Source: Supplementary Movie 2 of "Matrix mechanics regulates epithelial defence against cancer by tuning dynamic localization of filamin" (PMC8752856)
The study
The authors grow sheets of normal epithelial cells with a few oncogene-expressing cells mixed in, on collagen-coated polyacrylamide gels of different stiffness (1.2 to 90 kPa), and ask whether the stiffness of the matrix affects what becomes of the oncogene-expressing cells.

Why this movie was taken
It is the long-term live recording on the stiffest gel, 90 kPa. Normal MDCK (dog kidney) cells were mixed 40:1 with MDCK cells carrying doxycycline-inducible GFP-tagged HRasV12, a constitutively active Ras, and grown to a confluent monolayer; doxycycline was then added to switch on expression. Left panel: fluorescence, GFP-HRasV12 in green, marking only the transformed cells. Right panel: phase contrast of the same field, showing all cells (the supplement lists the panels the other way round). The printed clock runs from 0.0 to 60.5 h over 56 frames, about 1.1 h apart on average. Green is already visible at 0.0 h, so the exact delay after doxycycline is unsure. Scale bar 20 µm.

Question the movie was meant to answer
What happens over about 60 h to the GFP-HRasV12 cells, in position, number and shape, when normal cells surround them on a 90 kPa gel?

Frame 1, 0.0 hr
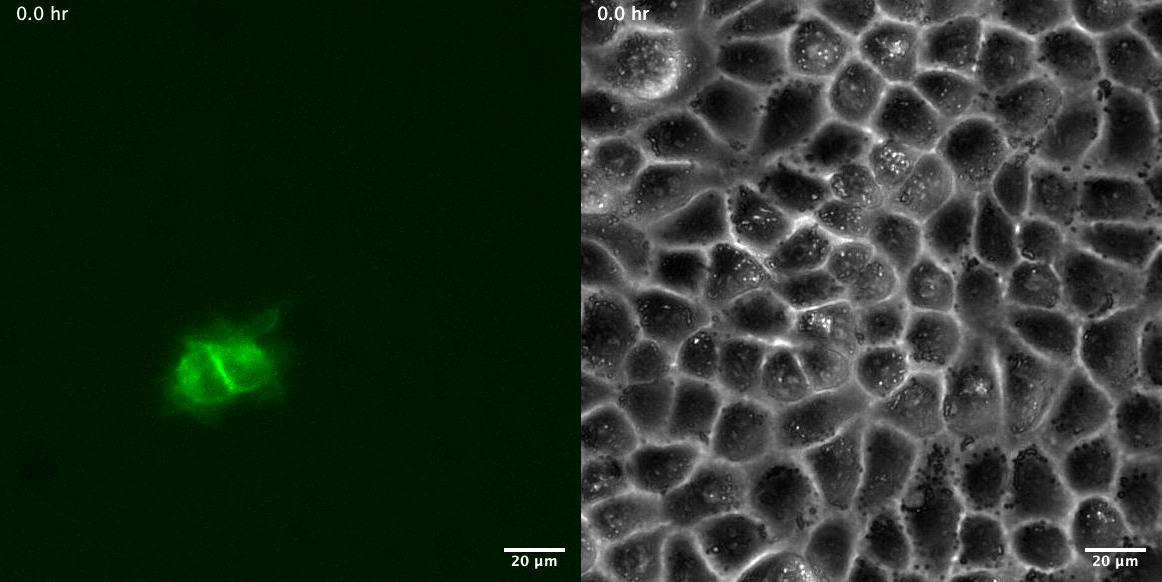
The system is an MDCK epithelium, a single sheet of kidney cells joined by cadherin junctions and pulled taut by actomyosin, gripping collagen through integrins and so able to sense how stiff the gel is. In such sheets on other substrates, normal cells commonly recognise RasV12 neighbours, accumulate filamin and vimentin against them, and squeeze them out apically, a defence called EDAC. Constitutively active Ras meanwhile signals through MAPK and PI3K, altering the mutant cell's contractility, height and protrusions. The experiment probes whether normal neighbours can still confine and expel these cells on a 90 kPa matrix, or whether the mutants persist, spread or multiply.

At this moment the mutants are still integrated. Two adjoining cells express GFP-HRasV12, possibly daughters of one division. The protein outlines them and is brightest along their shared border, as expected for lipid-anchored Ras where two plasma membranes meet. A thin process reaches from the pair between or beneath its neighbours, so the cells are already somewhat protrusive. In phase contrast they lie within the cobblestone sheet, without the bright, rounded outline of an extruding cell. The surrounding normal cells form a confluent layer, apart from one swollen, granular, GFP-negative cell far from the pair, probably dying or dividing.

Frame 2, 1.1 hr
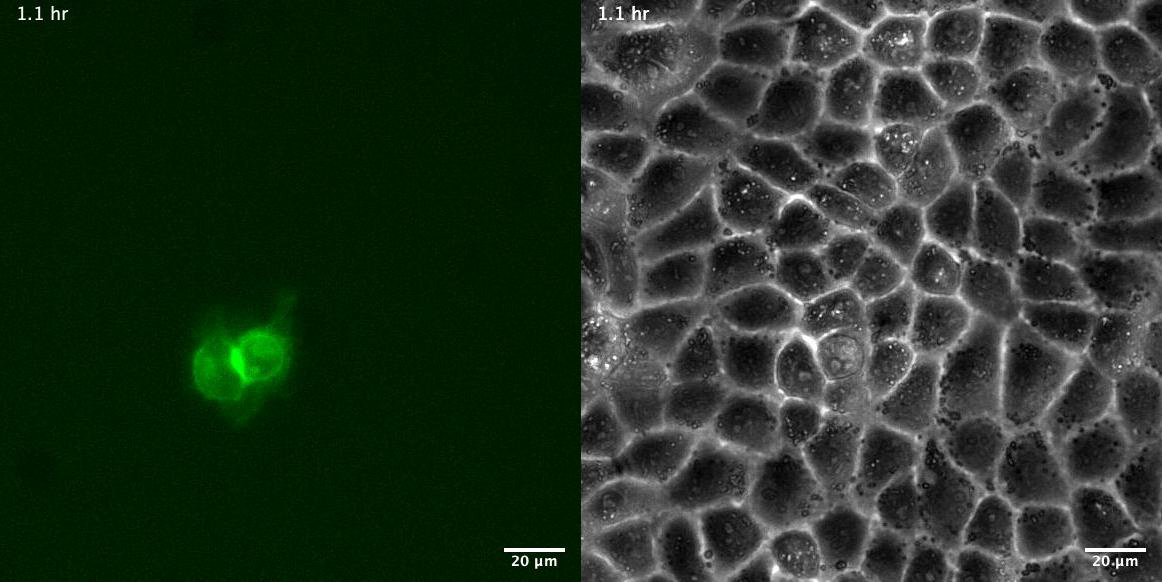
The two mutants are rounding up and pulling together while keeping their grip on each other and on the sheet. GFP-HRasV12 now outlines two compact, nearly circular bodies, and their long, straight shared border has shortened into a brighter, thicker patch. This suggests higher cortical tension, probably Ras-driven actomyosin contraction, squeezing from the neighbours, or both. In phase contrast one of them has a distinct circular outline and a paler interior, with a bright edge beside the pair, so it has probably grown taller. That fits an early apical bulge, although rounding before mitosis could look similar.

Neither cell has left: faint GFP-positive processes still extend past the rounded bodies, perhaps beneath neighbours. Normal cells shift and change shape but stay confluent, with no clear rosette closing around the pair.

The swollen normal cell has flattened rather than left: its bright dome has given way to a broad, granular cell with fine radial streaks in the same place. It has neither been expelled nor visibly died or divided, so its swelling was probably a temporary rounding followed by re-spreading.

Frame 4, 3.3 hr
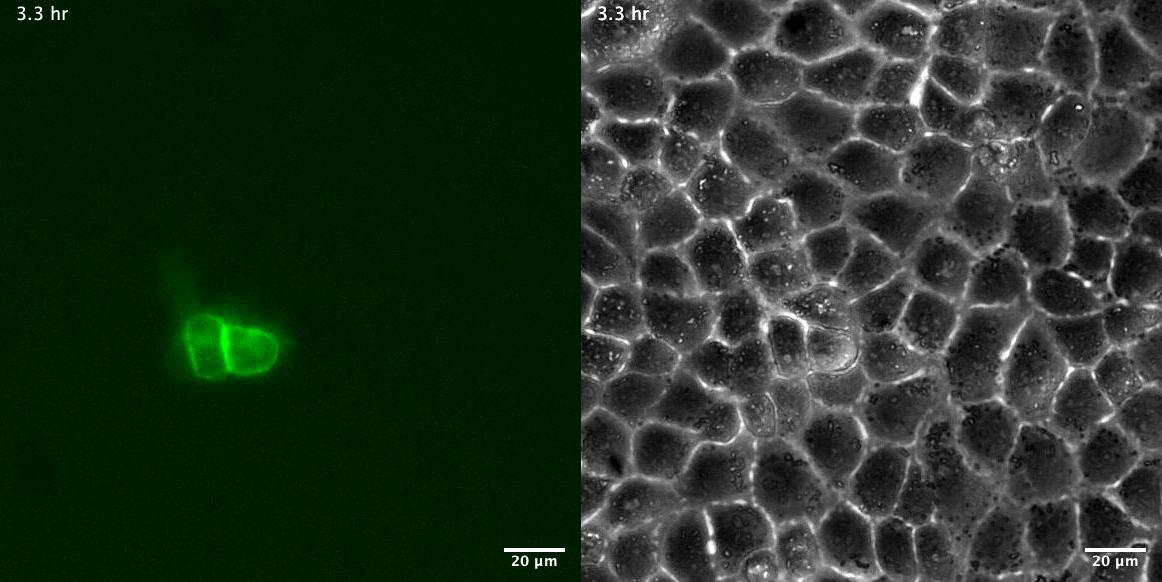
The two mutants have stopped rounding and are packing together like epithelial cells again, so the earlier contraction was a shape fluctuation rather than steady progress toward extrusion. Their GFP-HRasV12-lined shared border has lengthened from a short patch into a straight interface along the whole side of the pair, as expected if cadherin adhesion now outweighs cortical tension. There are still two cells, with no division seen, which weakens my suggestion of pre-mitotic rounding.

The pair is not symmetrical. One mutant is now narrow and box-shaped, while its partner keeps a rounded free edge, a paler interior and a sharp phase rim, so it is probably still domed above the sheet.

The mutants also keep probing: the earlier thin process is gone, and a faint, broad GFP-positive sheet appeared on another side, then narrowed. Its blur suggests it lies out of focus, possibly beneath neighbours. Normal cells slide and exchange positions but remain confluent, with no clear closing ring around the pair.

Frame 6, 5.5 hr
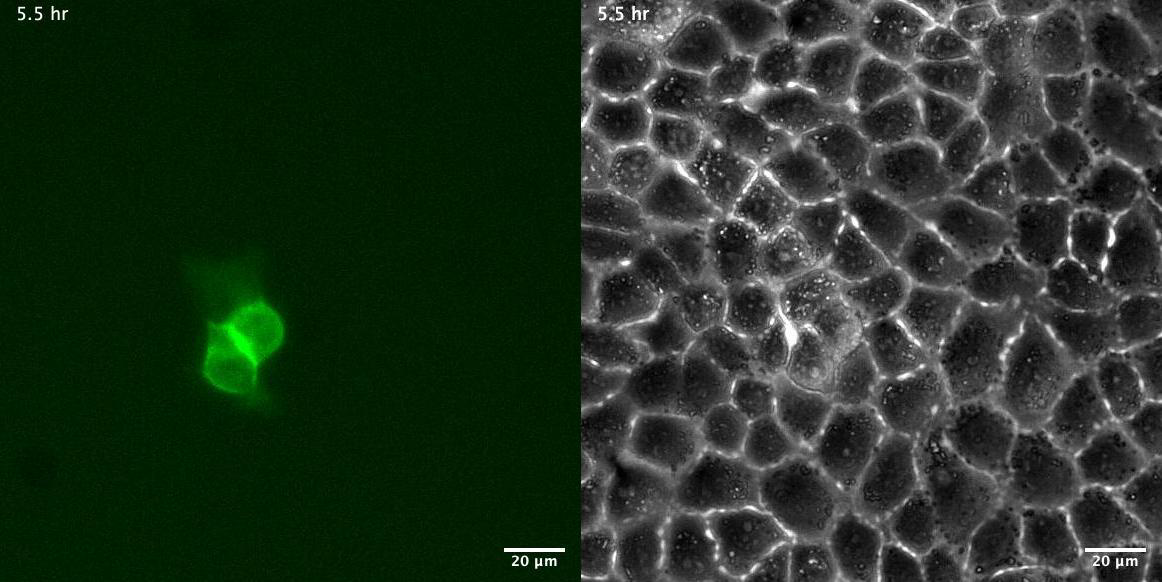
The mutant pair is turning as a unit while staying in the sheet, so this interval shows active rearrangement rather than expulsion. The GFP-HRasV12-rich shared border stays intact but swings by roughly 30° in about 2 h, and the two cells turn around it, so their mutual adhesion probably outlasts their looser contacts with normal neighbours.

The protrusions have strengthened. A broad, faint GFP-positive fan now reaches nearly a cell length from one side, and a smaller one has appeared on the opposite side. Normal cell outlines remain visible in phase contrast where the larger fan lies, supporting basal lamellipodia crawling beneath neighbours. Opposed traction from such sheets, perhaps through Ras–PI3K–Rac signalling and firm grip on stiff collagen, could turn the pair, though shuffling neighbours could also drag it round.

Both mutants still have rounded bodies, but the sharp phase rim on the domed cell has softened. A bright wedge at the pair's margin may be a small gap or a steep cell edge. No closing ring is evident.

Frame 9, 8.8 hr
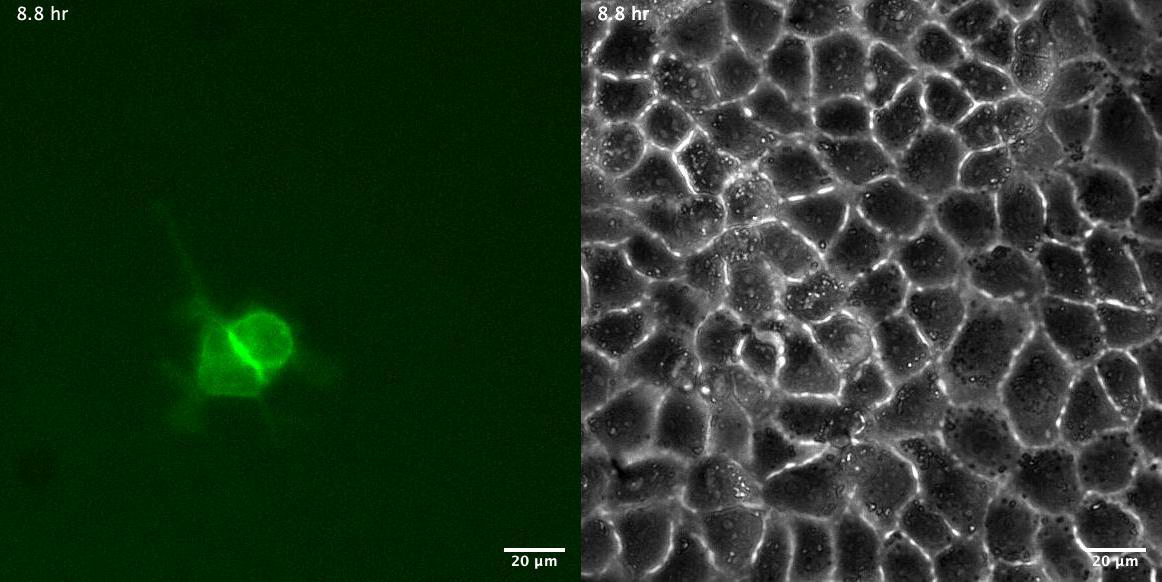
The mutant pair has stopped turning and is now reaching outward, spreading beneath the sheet rather than leaving it. The GFP-HRasV12-rich shared border kept its orientation throughout. The broad fan narrowed within about an hour, and by 7.7 h a thin process ran from the same side, about 40 µm long and past several normal cells. It persists at 8.8 h, joined by short, faint extensions on other sides. Its faintness, and the uninterrupted cobblestone along its path, favour a basal route. Ras-transformed MDCK cells are known to form such basal protrusions; grip on stiff collagen probably helps, though this movie alone cannot show that.

The two mutants still differ. One has become polygonal, dark and flat like a normal cell, while its partner remains round with a phase rim, probably domed.

The bright wedge thinned to a line, then curved around a small GFP-negative neighbour, so it was a shifting steep edge or narrow cleft rather than a widening gap. That neighbour may be compressed or rounding.

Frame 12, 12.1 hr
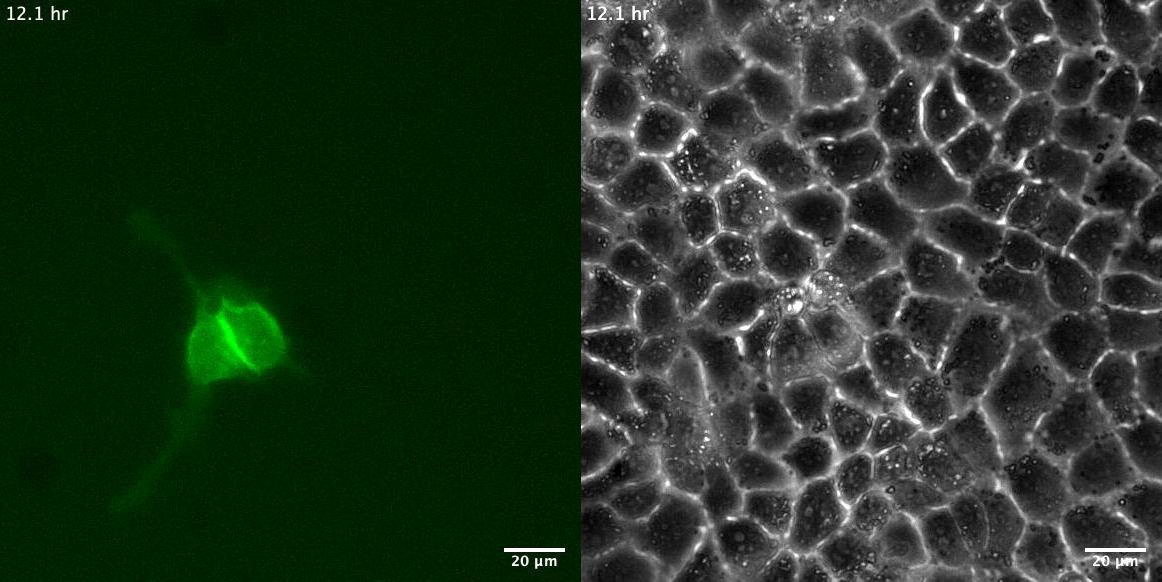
The mutant pair is consolidating its protrusions while its two cell bodies stay together in the sheet. Broad GFP-HRasV12 fans came first: one appeared on a new side by 9.9 h, and by 11.0 h it had become a roughly 50 µm process with a widened tip. The older thin process thickened over the same period and gained a blunt end. The two now point widely apart, suggesting separate leading edges, each probably Rac-driven and anchored to collagen. Normal cell outlines still cross their paths, again favouring a basal route.

The bodies are converging in shape. The formerly round mutant is now more angular, and the one I called flat has become paler, with both sharing a fine curved phase rim; both may now be raised, though a focus shift could contribute. Their shared border remains bright, and there has been no division.

At the pair's edge, granular GFP-negative cells have become compact and bright by 12.1 h. They may be stressed or dying, so not all distress here belongs to the mutants.

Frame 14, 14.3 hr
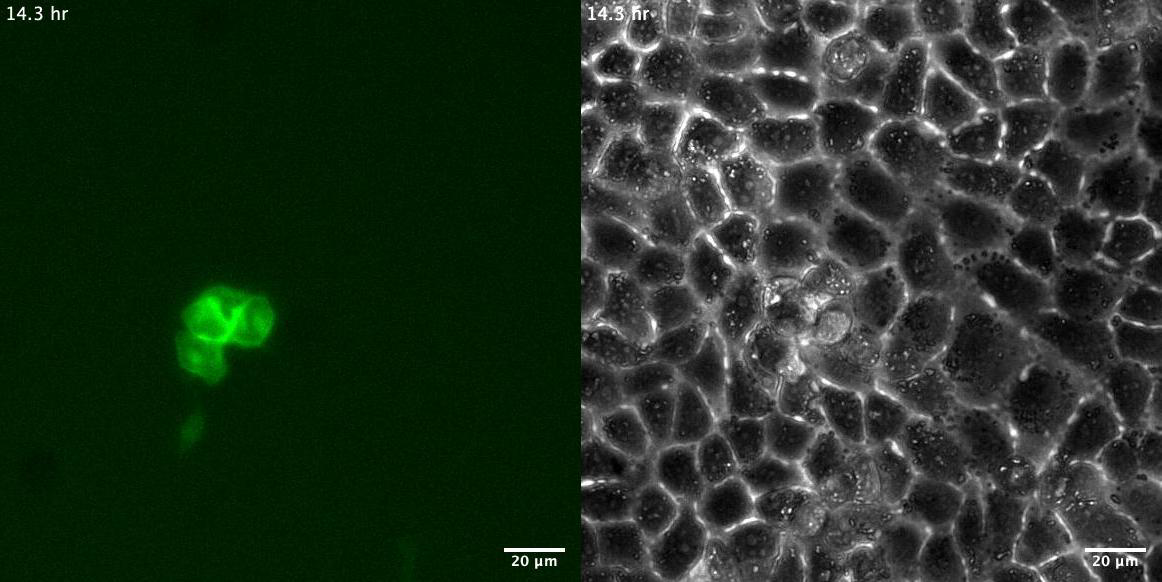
The mutant group has probably gone from two cells to three by division, while pulling in its long protrusions. By 13.2 h one mutant had rounded into a bright, nearly circular body with a distinct phase outline, as in mitotic rounding. By 14.3 h GFP-HRasV12 outlines three compact lobes meeting at bright, branching borders, which fits daughters still adhering to each other and to the undivided partner. No chromosomes or cleavage furrow are visible, so contraction and membrane folding remain an alternative.

The process on one side had shortened to a stub by 13.2 h, while the opposite one persisted, thinned. By 14.3 h only a faint GFP-positive patch remains along the latter's path, either a shed fragment or a tip joined by an undetectably thin tether. Traction on the matrix has probably fallen as the cells contracted.

Bright rims and clefts suggest that the group is raised, but it remains in a confluent sheet. A granular GFP-negative neighbour still abuts it.

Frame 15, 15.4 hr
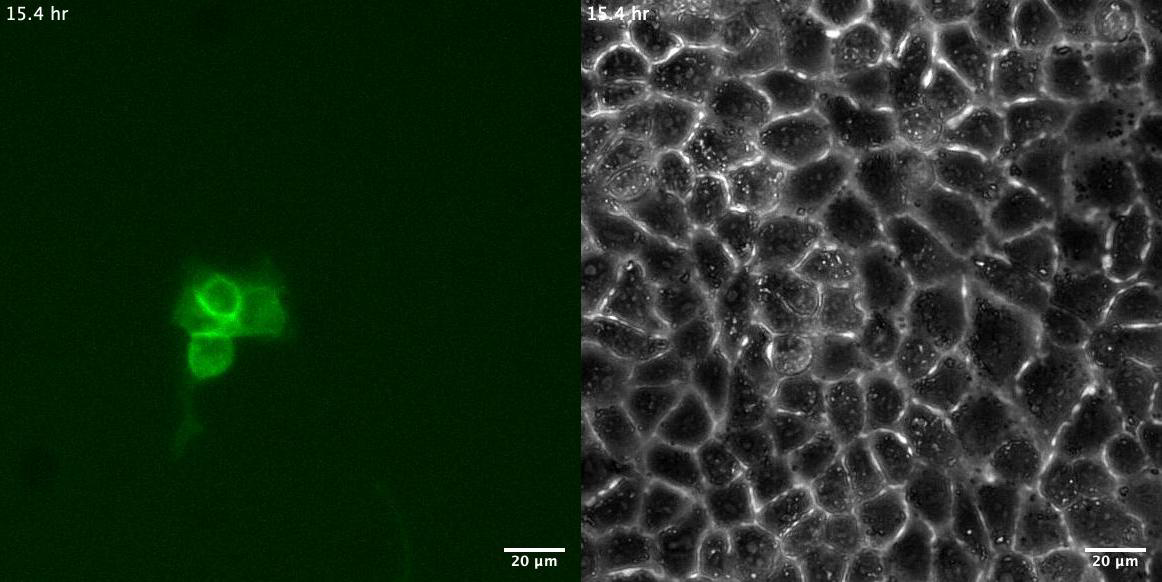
The mutant group is relaxing and spreading back into the sheet, and still resolving into at least three bodies supports the division I inferred. The mutant that was a compact sphere is now a flat, angular cell with fine spiky GFP-HRasV12-positive edges, as expected if post-mitotic cells re-adhere and resume Rac-driven protrusion. Another forms a bright GFP ring about 14 µm across, surrounded by fainter, flatter signal. The curved phase edge there suggests that it overlaps a mutant sister, probably domed above it, although a cell-in-cell arrangement or large vacuole could look similar.

Relaxation is not uniform: the mutant nearest the old process has rounded into a granular sphere, so it may be entering mitosis, stressed or bulging. From its side a thin GFP strand reaches the faint distal patch, so that patch was probably a tethered tip, not a shed fragment.

The pair was not alone in probing the sheet. A separate, very faint GFP-positive process, just visible at the field's edge by 14.3 h, now curves in for about 35 µm, far from the group, probably sent by another mutant outside the field.

The bright clefts and compact debris around the group have largely cleared, and the sheet stays confluent. No mutant has been expelled.

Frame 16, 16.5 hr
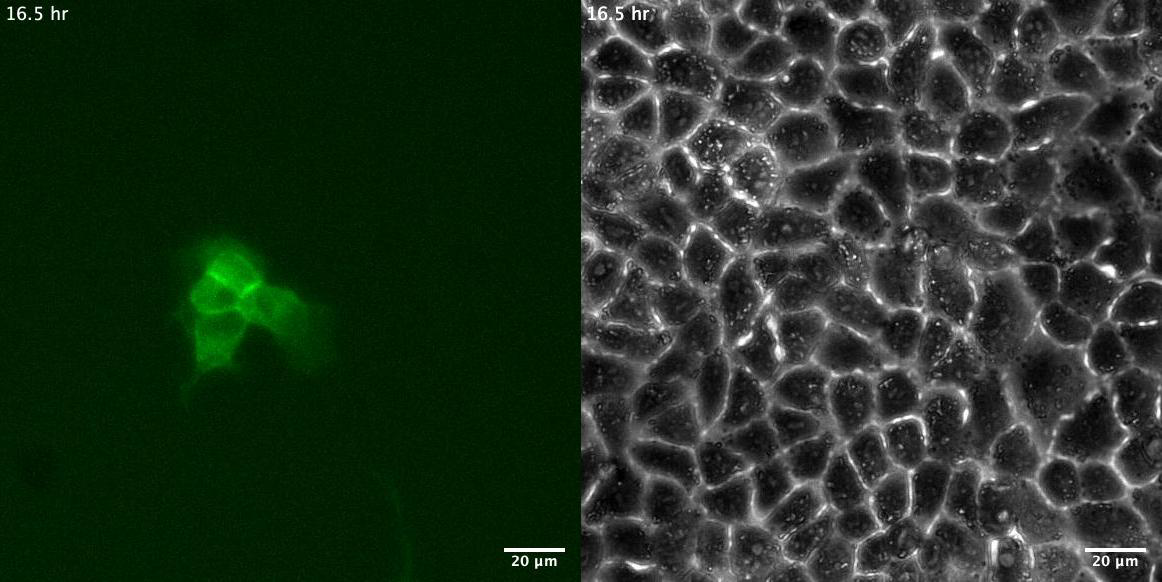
The mutants have settled into a cluster of four adherent cells that is spreading within the sheet. GFP-HRasV12 now outlines four bodies meeting at bright, branching borders, so both members of the original pair have probably divided, although no cleavage was seen and the fourth cell may already have been hidden in the overlap.

The former GFP ring is gone and separate cells sit side by side there, which favours overlapping sisters over a cell-in-cell structure or vacuole. The granular sphere has become an angular, phase-dark cell without visibly splitting, so its rounding was probably post-mitotic or transient, not entry into a new mitosis.

Protrusion has changed sides: the old strand is reduced to a stub and its distal patch is no longer visible, while the mutant on another flank extends a diffuse fan about 20 µm long, probably beneath neighbours. Bright clefts have opened beside the lower mutant, suggesting locally strained or steep contacts, but the surrounding sheet stays confluent and no mutant is leaving.

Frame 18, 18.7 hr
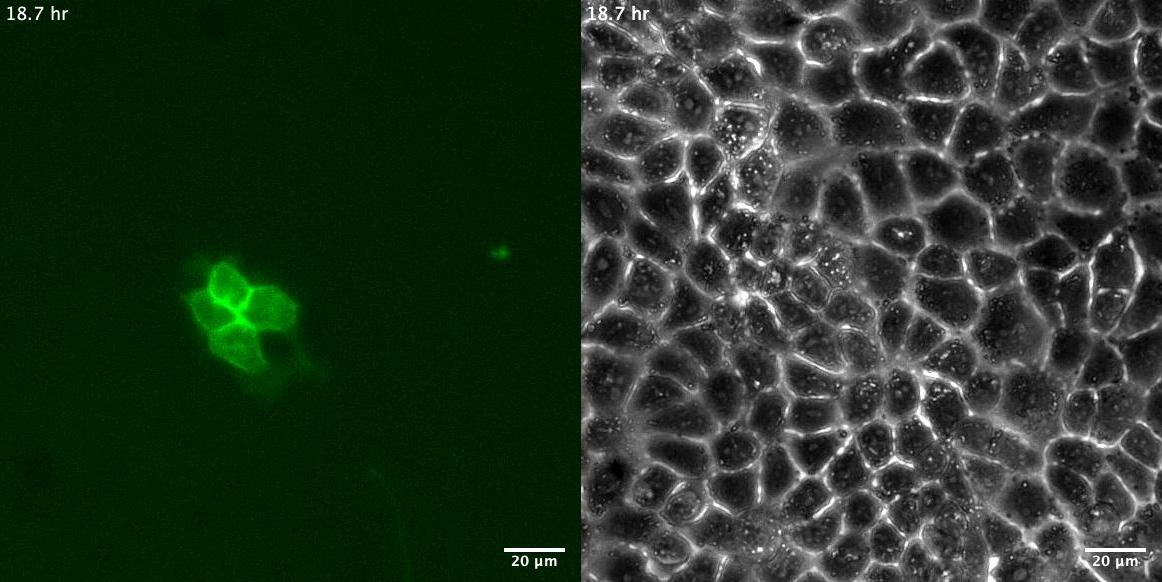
The four mutants have settled into a compact, clover-like group, gripping one another in the sheet rather than scattering or being expelled. GFP-HRasV12-lined borders now converge on one bright central junction, already forming by 17.6 h, which suggests that mutual adhesion is drawing the sisters together. The stable count strengthens the case for four cells. In phase contrast they are polygonal, with fine rims and no bright, rounded profile, and the clefts beside the lower mutant have closed.

Protrusion continues at lower intensity: a faint fan on one flank at 17.6 h has mostly retracted by 18.7 h, while faint GFP-positive arms persist around a GFP-negative neighbour, probably basally. The separate process from beyond the field also persists, its tip still tens of micrometres from the group, so it has not linked up with it.

Small, granular GFP-negative cells are crowded beside the group around a bright point, so normal cells may be under local compression, though death is not shown. A tiny GFP-positive speck has appeared over 60 µm away; whether it is debris or a fragment is unclear.

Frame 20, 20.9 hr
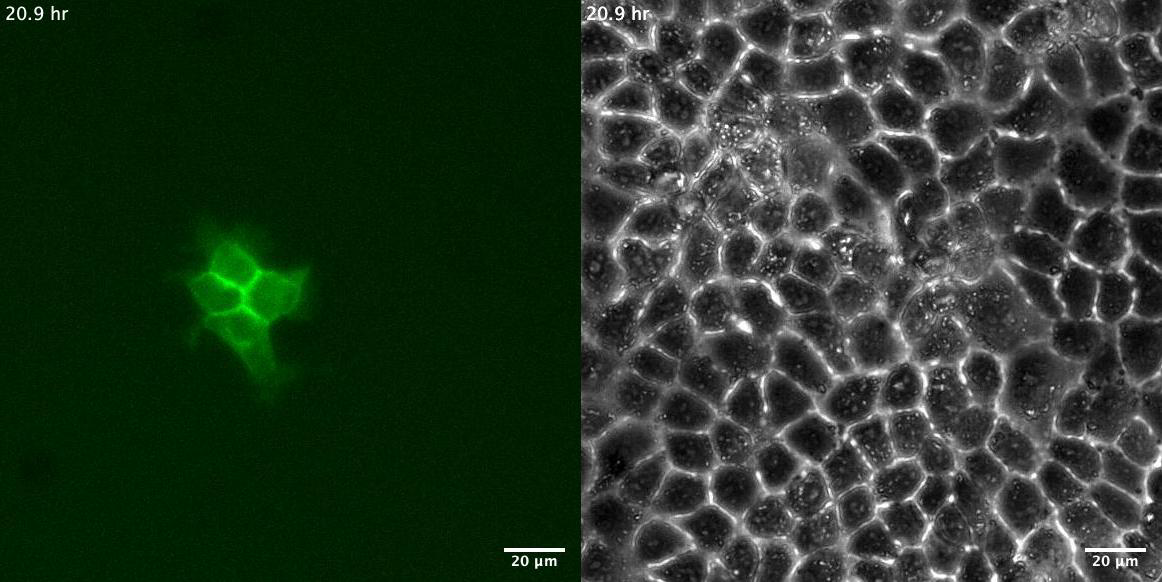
The four mutants are rearranging their contacts while staying joined, and are again reaching outward. Their GFP-HRasV12-rich borders, which met at one central point, now form two three-way junctions linked by a short new interface between two facing sisters. Epithelial cells commonly exchange neighbours through such four-way points, probably here by junctional actomyosin contraction and cadherin adhesion. The count stays at four, with no division or loss.

Protrusion is increasing. The lower mutant has lengthened into a tapering tail of about 20 µm, replacing the arms around its GFP-negative neighbour. Its sisters carry faint fans and pointed edges on other flanks, so the cluster has no single leading edge and is probably spreading basally. By contrast, the process from beyond the field shortened at 19.8 h and was gone by 20.9 h, so the outside mutant's probing, like the pair's, was reversible.

In phase contrast the mutants remain polygonal, with no rounded extruding profile. A granular normal cell still sits in a notch between two of them, and farther off granular cells with overlapping outlines suggest crowding or partial stratification. The distant GFP speck had vanished by 19.8 h, favouring drifting debris.

